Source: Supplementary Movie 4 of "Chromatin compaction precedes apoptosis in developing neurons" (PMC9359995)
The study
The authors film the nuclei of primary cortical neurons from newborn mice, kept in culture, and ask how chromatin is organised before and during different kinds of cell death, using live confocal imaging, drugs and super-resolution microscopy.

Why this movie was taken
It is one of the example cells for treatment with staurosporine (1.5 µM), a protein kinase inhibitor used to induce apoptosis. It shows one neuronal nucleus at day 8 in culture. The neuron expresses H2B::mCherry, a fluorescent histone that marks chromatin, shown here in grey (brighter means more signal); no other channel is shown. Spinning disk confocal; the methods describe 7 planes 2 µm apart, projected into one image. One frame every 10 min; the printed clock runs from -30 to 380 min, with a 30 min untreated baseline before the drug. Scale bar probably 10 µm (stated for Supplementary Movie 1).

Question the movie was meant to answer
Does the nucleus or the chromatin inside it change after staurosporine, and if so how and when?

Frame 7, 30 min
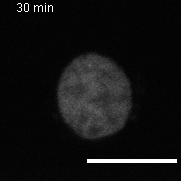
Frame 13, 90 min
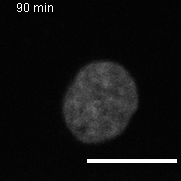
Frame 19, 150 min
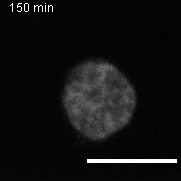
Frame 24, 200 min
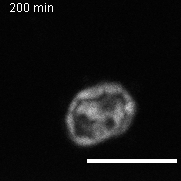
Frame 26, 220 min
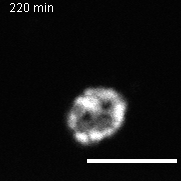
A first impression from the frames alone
Chromatin becomes granular about two hours before the apoptotic ring. Seen: from about 70 min the smooth H2B signal breaks into small dense foci and paler gaps, which coarsen into short strands by 190 min while the outline stays unbroken. The earlier notes put the fine mottling at about 1.5 times baseline by 90 min and 2 times by 190, and report that the study's untreated neuron became smoother. Known: textbook apoptotic condensation is a late, caspase-driven step. Inference: a separate, graded compaction may come first, from kinase inhibition, transcription loss, ion or water loss, or ATP decline. Crowding by the slow shrinkage could also contribute, although the earlier notes report granulation with little prior shrinkage in a second treated neuron.

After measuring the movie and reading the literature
Chromatin roughens before a neuron's nucleus collapses
In a mouse neuron treated with staurosporine, the chromatin looks steadily grainier for about three hours before the nucleus condenses, which is the main, already published conclusion of the study that made the movie.

The grainy chromatin before the apoptotic ring is visible, but it is the published headline of the source study, and this movie alone is weaker evidence for it than it looks.

The interior H2B signal grows more uneven. Small-scale contrast is 1.18 times baseline at 30 min, 1.37 at 90 and 1.75 at 190, then jumps within one frame when the ring appears at 200 min. Noise, clipping and simple shrinkage do not produce this. A sharper image might: the nuclear edge sharpens in parallel, and blurring later frames to the baseline edge reduces the rise to 0.95-1.13 times. That correction probably goes too far, since a nucleus that rounds up also gains a steeper edge, but no z-stack is available to decide. Two details are also not supported: the rise starts before 70 min, and coarser texture appears only in the last frame before the ring.

The second staurosporine neuron is the better example. Its contrast rises 1.40 times by 150 min at unchanged area, and 1.23-1.31 times remains after the same blurring. The untreated neuron becomes smoother. The necrosis-like neuron granulates before its marked swelling. The spontaneously dying neuron goes against the sequence, losing a third of its area before its contrast rises. In this movie area loss and granulation begin together.

That the early compaction does not need caspase-3 is shown by the paper, not by the movie, which has no caspase channel. Across 518 staurosporine neurons, edge count and edge density rise by 40 min, while caspase-positive cells and mean shrinkage are significant only at 240 min, and a caspase-3 inhibitor leaves compaction unchanged. Super-resolution data from fixed nuclei also shift toward higher density at the granular stage, in six cells. More than half of treated neurons granulate without apoptosis by 6.5 h, and a tenth of controls do too, so granulation by itself need not mean death (inference).

The cause is untested. Transcription loss was raised by a reviewer; nuclear myosin IC is already lower at 2 h; staurosporine reduces cell volume in HeLa; energy stress compacts chromatin in cardiomyocytes.

The caption of this movie names the granulation, and Figs 1, 2, 3, 5 and 6 and Supplementary Fig. 5 show or quantify it. What remains is a caution: among three apoptotic example cells, only one clearly granulates before any loss of projected area.

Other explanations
1. Focus, rounding or rotation. Main rival for this movie: about 30% that it explains most of the measured rise. For: edge matching leaves 0.95-1.13x; edge and contrast correlate (rho 0.80); the nucleus turns and changes outline. Against: blurring lowers fine contrast to 0.71-0.81x, below baseline, which suggests over-correction; Movie 3 survives. No z-stack is available to settle it.
2. Crowding by shrinkage: contributor, about 10% as the main cause. For: rho -0.87 between area and contrast. Against: scaling gives 1.07x; Movie 3 has no area loss; Movie 2 loses 34% of its area by 150 min with contrast 0.98x.
3. Camera noise, clipping or display scaling: under 2%.
4. Early caspase-3: under 10%, from the inhibitor arm; not testable in this movie.
5. Transcription loss, ion or water loss, ATP decline: cannot tell. A reviewer raised transcription loss. Nuclear myosin IC is already lower 2 h after staurosporine, a correlate and not a shown cause.

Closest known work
PMC9359995 (opened; source) is the nearest: same cell, observation, quantification and caspase-inhibitor test. Nothing of the finding is left as new; only the varying order of shrinkage and granulation in the example movies, and the edge-matching caution, are not spelled out in what I read.
PMC3430301 (opened, passages): staurosporine reduces whole-cell volume in HeLa within 2-5 min, upstream of caspase-3/7; same drug, but no chromatin texture and not neurons.
PMC4635527 (opened, passages): reversible chromatin compaction in HL-1 cardiomyocytes under ischaemia, with lower ATP and RNA synthesis; different trigger and cell.
PMC8099114 (opened, passages): tagged nucleosomes in neurons reorganise within minutes with activity; no apoptosis.
PMC3694102 and PMC2713420 (abstracts only): ATP-depletion hypercondensation; late nuclear events that depend on caspase-3.

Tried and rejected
Rejected as full explanations: noise floor, isotropic shrinkage, clipping, repeated frames. Not rejected for the main movie: sharper focus or rounding. Failed predictions: coarsening before 190 min; granulation before area loss in every apoptotic movie. Mask erosion of 6, 10 or 14 px keeps the direction of every movie's trend at 150-190 min.
Could not be run: caspase signal, 3D volume, transcription, washout.
Limits: the gain-2 view of Movie 1 was saturated, so its smoothing comes from unscaled measurements; Movie 1 has up to 2.3% clipped pixels, mostly early, which would lower its early contrast; Movie 3 is unreliable after about 250 min. Literature searches found no closer earlier report, within open-access titles and abstracts.

